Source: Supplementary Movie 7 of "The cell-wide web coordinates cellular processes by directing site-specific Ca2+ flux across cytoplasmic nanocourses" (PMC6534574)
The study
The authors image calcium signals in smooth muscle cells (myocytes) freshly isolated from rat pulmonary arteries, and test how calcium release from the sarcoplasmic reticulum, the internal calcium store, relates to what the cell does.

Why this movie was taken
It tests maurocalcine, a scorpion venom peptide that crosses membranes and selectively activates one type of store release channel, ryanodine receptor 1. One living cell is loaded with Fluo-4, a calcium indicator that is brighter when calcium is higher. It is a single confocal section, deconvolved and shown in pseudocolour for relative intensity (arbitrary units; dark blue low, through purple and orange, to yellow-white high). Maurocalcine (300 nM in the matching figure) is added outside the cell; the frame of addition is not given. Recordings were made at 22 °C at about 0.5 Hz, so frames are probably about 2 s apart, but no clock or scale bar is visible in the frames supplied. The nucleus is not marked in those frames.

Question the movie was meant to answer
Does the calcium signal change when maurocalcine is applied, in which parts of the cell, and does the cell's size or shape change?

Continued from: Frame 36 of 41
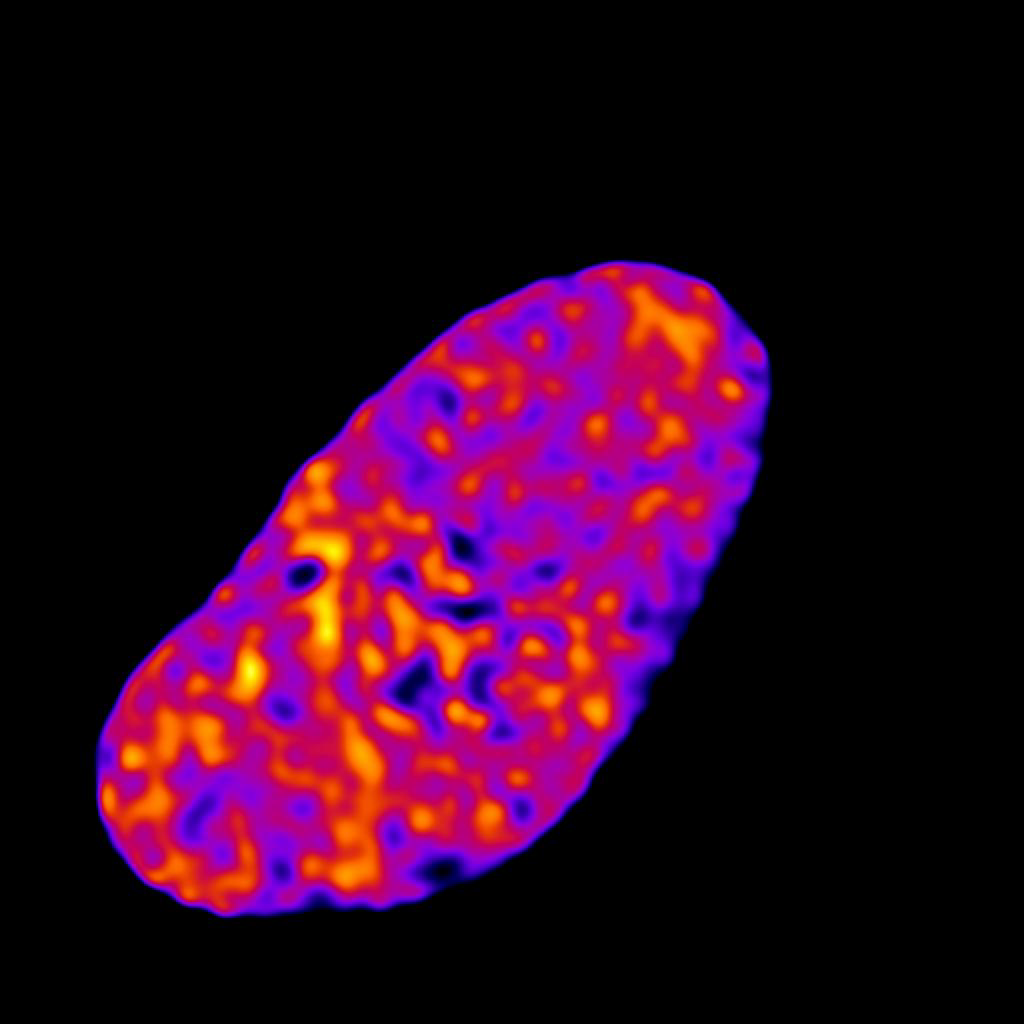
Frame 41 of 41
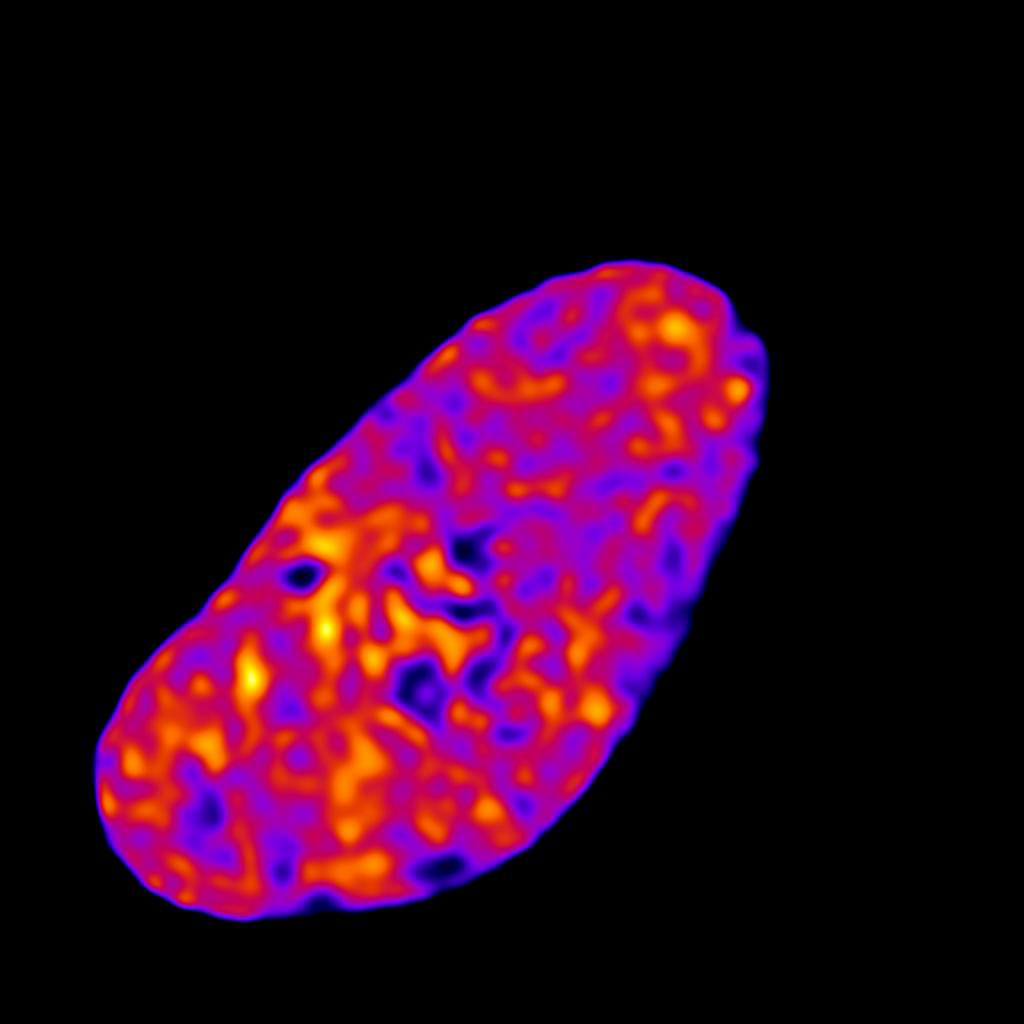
The myocyte ends near its calcium level at frame 36, after one brief cell-wide upswing that doesn't hold. Fluo-4 creeps up by frame 38, peaks in both halves at frame 39, then falls back over the next two frames. Several of the strongest remaining foci brighten with it, though they stay well below their level at the start. Such a shared rise could be pooled SR release, but illumination could also produce it.

The larger half still keeps an intermediate signal where it began mostly dim, while the branching band and central gaps persist. If maurocalcine is acting, RyR1 leak probably settles into a modest, unsteady balance with SERCA uptake and extrusion, rather than a wave or store-emptying surge.

The cell never contracts. It gains about another 0.6% by frame 38 and then holds, so lengthening has stalled at nearly 8% overall, with the broad half narrowed by about 6%. That fits slow relaxation while interior calcium remains modestly raised, with release apparently uncoupled from contraction; without the addition time or a control, neither can be pinned on RyR1.

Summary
A pulmonary artery myocyte balances SR release against SERCA uptake and extrusion, and where calcium rises helps decide between contraction and relaxation. Through about frame 14 (probably about 26 s) Fluo-4 showed a fairly steady pattern of foci over a dim interior, with the strongest foci slowly fading. The signal rose at frames 15–16 (30 s), dipped by frame 18, was high at frames 20–21 (40 s), then fluctuated, with a held rise at frames 29–32 and a brief one at frame 39 (76 s). By the end the typical signal was about a quarter higher than in the first 11 frames, while most of the strongest early foci were weaker.

The cell lengthened by nearly 8% and its broad half narrowed by about 6%. Lengthening began around frame 6, before the clear calcium rise, ran at a near-constant rate and stalled around frame 38. Internal foci and dark spots separated along the cell too. Lengthening with narrowing fits relaxation better than swelling. The cell never contracted. Movement or tilt through the section remains possible.

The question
Partly. The calcium signal changes: compare frames 1 and 11 with 21, 31 and 41. The gain is clearest in the dim interior of the larger half, with smaller, patchy gains along the margin; the branching band and far-end focus gain little or fade. It is not confined to a subplasmalemmal layer, although RyR1 is densest there in these cells (PMC7587525), and no wave is resolved. Shape also changes: the ends separate and the flanks draw in, measurable by frame 11, visible at 21 and clearest at 31 and 41. In the same study's movies, a resting myocyte dimmed and shrank by about 2% in both length and width, and one given angiotensin II shortened even before its calcium wave. So neither interior brightening nor elongation is routine drift, but those are different cells. The movie cannot attribute either change to maurocalcine or RyR1, because the addition time is unknown and there is no matched vehicle or blocker control.

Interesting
1. Foci fade as the interior brightens, but their fading starts in the first frames, before the rise. Foci and interior both fade in the resting cell, so bleaching probably contributes here; local store depletion or redistribution could add to it. The interior brightens against that trend. Several early foci are at the top of the display, so their loss is underestimated. High confidence in the pattern, low in the cause. Test with an SR-targeted calcium sensor and a calcium-insensitive dye.

2. Elongation starts before the clear interior calcium rise and doesn't reverse when calcium dips. Release near the plasma membrane, too small or too local to see here, may drive potassium channels or extrusion, as in beta-adrenoceptor relaxation of these arteries (PMC7587525), or the cell may have been relaxing before the peptide acted. High confidence in elongation, low in mechanism. Test with a marked addition time, membrane marker, vehicle control, RyR block with tetracaine or RyR1 knockdown, and potassium channel or extrusion inhibitors.

3. Compact dark spots persist near the band and centre. Most central gaps shrink as their surroundings brighten; one stays sharply outlined, with a faint centre in the later frames. They could be vacuoles, organelles or part of the nucleus, whose nucleoplasm is dimmer than cytoplasm in these myocytes (PMC7587525). High confidence that they persist, low in identity. Test with nuclear, lysosomal and mitochondrial dyes, and a calcium-insensitive cytosolic dye.

